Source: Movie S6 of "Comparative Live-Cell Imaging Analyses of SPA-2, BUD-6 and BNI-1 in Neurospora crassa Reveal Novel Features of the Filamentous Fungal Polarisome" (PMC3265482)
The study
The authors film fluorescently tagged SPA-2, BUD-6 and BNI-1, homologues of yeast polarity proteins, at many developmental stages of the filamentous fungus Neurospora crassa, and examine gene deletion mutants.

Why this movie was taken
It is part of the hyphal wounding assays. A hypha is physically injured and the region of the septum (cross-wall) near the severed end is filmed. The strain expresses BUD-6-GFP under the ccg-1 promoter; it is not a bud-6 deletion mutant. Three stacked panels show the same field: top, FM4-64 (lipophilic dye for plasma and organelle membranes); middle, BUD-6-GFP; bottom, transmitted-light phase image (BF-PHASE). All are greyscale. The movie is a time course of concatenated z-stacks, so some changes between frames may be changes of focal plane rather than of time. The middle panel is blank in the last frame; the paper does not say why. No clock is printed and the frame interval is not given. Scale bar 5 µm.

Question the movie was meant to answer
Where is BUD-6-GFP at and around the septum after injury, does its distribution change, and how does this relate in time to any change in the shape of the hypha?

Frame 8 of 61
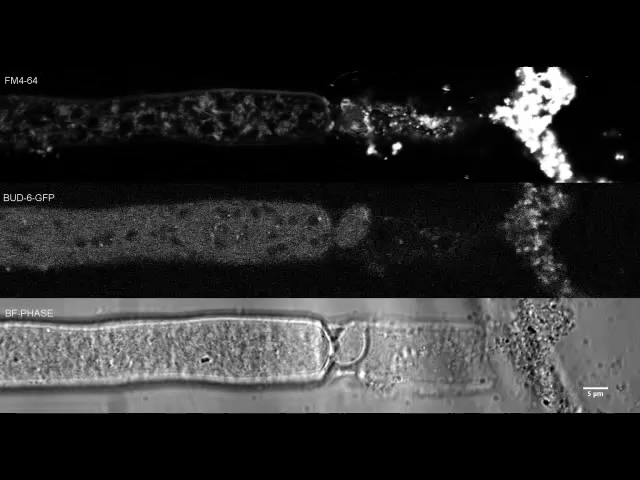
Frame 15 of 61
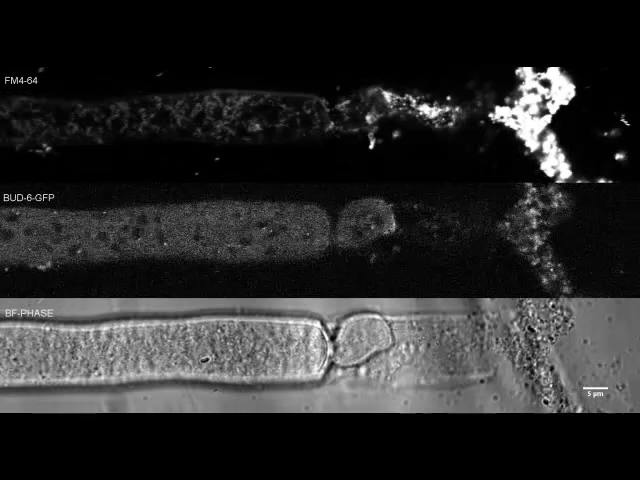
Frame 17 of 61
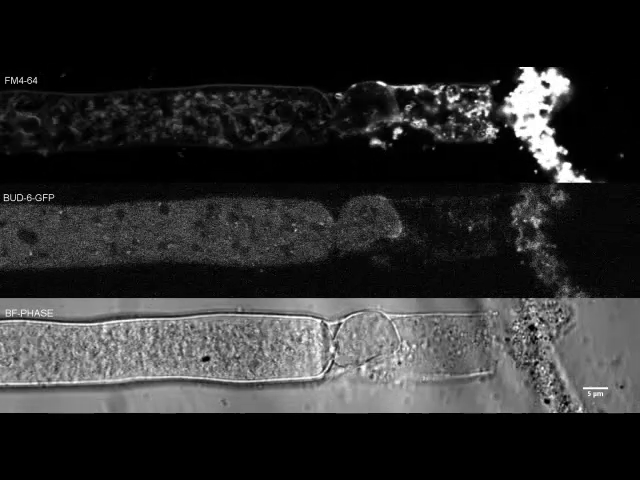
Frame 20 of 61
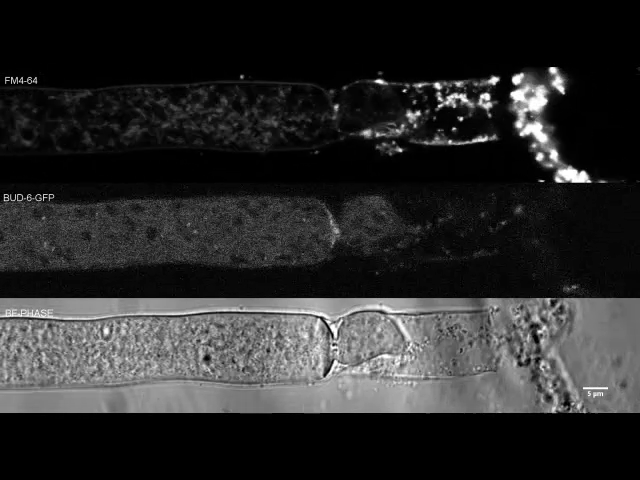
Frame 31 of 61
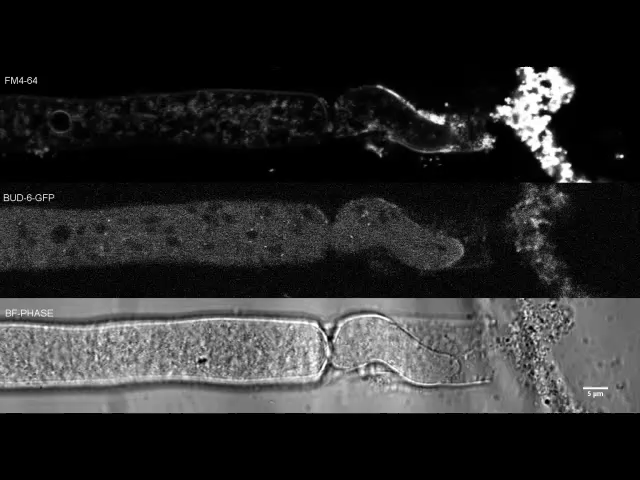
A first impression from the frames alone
The BUD-6 patch moves around the outgrowth's cortex before the hypha turns. Seen: BUD-6 caps the corner pressed against one side wall (frame 9), lines the free front (frames 15-17), then compacts at the corner nearer the midline and opposite wall (frames 18-23). A narrower tube then emerges from that corner and runs along the opposite wall (frames 30-31). Inference: the blocked growth site is abandoned and polarity is re-chosen before the shape changes. This could be mechanosensing of the wall, or a wandering polarity cluster that stabilises where the surface yields. The alternative is that BUD-6 merely follows whichever surface is already expanding.

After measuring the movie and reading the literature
BUD-6 patch shifts as a regrowing tip turns
In one cut fungal filament regrowing inside its dead neighbour, a patch of the polarity protein BUD-6 shifts from one corner of the bulge to another as the bulge turns, but the film is too coarse in time to show that the patch moves first, and the first growth site does not look blocked.

The first reader's claim needs the BUD-6 patch to move before the bulge turns. The deciding test, timed slices at known depth in several turning hyphae, cannot be run here: this is one hypha and one turn, and the other BUD-6 wound movie shows none.

The film is nine focal stacks, with one GFP slice missing, so from frame 14 the GFP panel runs one slot ahead. Shifting it back makes the outlines agree by eye. Three GFP frames therefore sit above an earlier shape, which can make BUD-6 look early. Figure 4C labels imply about a minute between later stacks (inferred).

The patch is real: 1.29 to 1.66 times the rest of the cortex in 12 of 12 slices, and visible in projections. It is at the upper corner in stack 2, low on the front in stack 3, and at the tube tip in stacks 4 and 5. The move is not clean: in deeper stack-3 slices the brightest point is still on the upper side. The change across frames 15 to 18 lies within one stack and mixes depth with time.

Near mid-plane the patch is within about a micrometre of the rightmost outline point in 8 of 8 slices; in the third, mostly deeper set, only 1 of 4. At the turn it is behind the centre of the coming growth in 6 of 6 slices, two by less than the measuring radius, and nearer past growth in 5 of 6. Other measures lean the other way: at stack 4 it is nearer the coming growth in 3 of 3, at stack 2 it is past the centre of earlier growth in 2 of 3, and the stack 1 bud cap sits on the side the outgrowth takes next. Across stacks 2 to 5 the split is 6 to 6, and correlations with past or future growth pass a circular-shift test in only 3 of 12 each. Order is unresolved; a lead shorter than a minute is possible.

The first site does not look blocked: cortex under the stack 2 patch advanced 17 and 12 pixels in two sets, near the maximum, but 4 in the third. Wall sensing is untested.

By eye, BNI-1 caps a wall corner where a second tip then appears, which favours the rival; SPA-2 reaches a corner and its film ends.

The paper prints the first and last patch positions and states for BNI-1 that clusters relocate before turning. Contact-driven Spitzenkorper movement is known in Candida and Neurospora. What is left is the intermediate BUD-6 positions in one hypha.

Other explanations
1. Polarity re-chosen before the shape changes (first reader). For: the stack 1 cap; T4 (3 of 3 nearer the coming growth); T2 in 2 of 3 sets past earlier growth; BNI-1 precedent in the paper and Movie S11. Against: at the turn nearer past growth in 5 of 6 slices; the cortex under the T2 patch went on growing (12-17 px) in 2 of 3 sets, though only 4 px in the third. Likelihood 0.25.
2. One broad cap sampled at different depths. For: f15-18 progression lies within one stack; upper cortex is brightest in f17, f19, f20. Against: separate bright corners in projections of stacks 2-4. Likelihood 0.1.
3. Panel misregistration created the apparent lead. Real from frame 14; it does not create the relocation. Likelihood that it contributed to the 'before' impression 0.4 (not exclusive).
4. Mechanosensing of the wall. Not testable: one hypha, no force or wall readout. The old wall appears to bulge by eye; the outgrowth's top edge goes from y 18-21 to y 14. Likelihood 0.05.

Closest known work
Nearest: PMC3265482 (source, opened): same film and cap; 'cluster relocates before the tip turns' is stated for BNI-1 in growing hyphae. Left as new: only the intermediate BUD-6 positions (stacks 3-4) in one turning regrowth.
PMC4371639 (C. albicans, opened): the Spitzenkorper translocates across the apex to the contact point; on perpendicular collision a new tip emerges while it still oscillates, so it does not absolutely predict direction. Differs in species, marker and imposed obstacles.
PMC6613077 (N. crassa in microchannels, opened): the Spitzenkorper presses toward the obstacle at acute angles; frontal hits dissolve it and split the tip. Different marker, no wound regrowth.
PMC12387980 (N. crassa regeneration, opened): fimbrin patches form an apical cap after injury; no turn in passages read.
PMC3210136 (N. crassa CDC-42/RAC, opened): CDC-42 marks branch sites at least 1 min before emergence; branches, not redirected tips.
PMC9027094 (yeast mobile polarity sites, abstract only): guided by pheromone.

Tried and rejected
Contours on the mean of the brightest three slices were dropped: projection noise hid the cap visible in stacks 4-5, so the measure failed on a known case; replaced by single slices. Stack 1 segmentation first picked debris and was redone. The T4 past-gain centre (41-71 px from the patch) is a weak measure: the largest past gain at T4 in set A, (72,425), is close to the patch (66,428). Stack 6 was not used for order (tip at the mask limit, bright debris); stacks 7-9 were not contoured. Phase correlation was unreliable for drift, so stacks were aligned on the septal neck. NOT RUN: time-depth separation within a stack (needs timed slices), depth-matched comparison between stacks (no depth label), other turning BUD-6 regrowths (none in the movies opened), bud-6 or bni-1 mutants and wall force (no data).

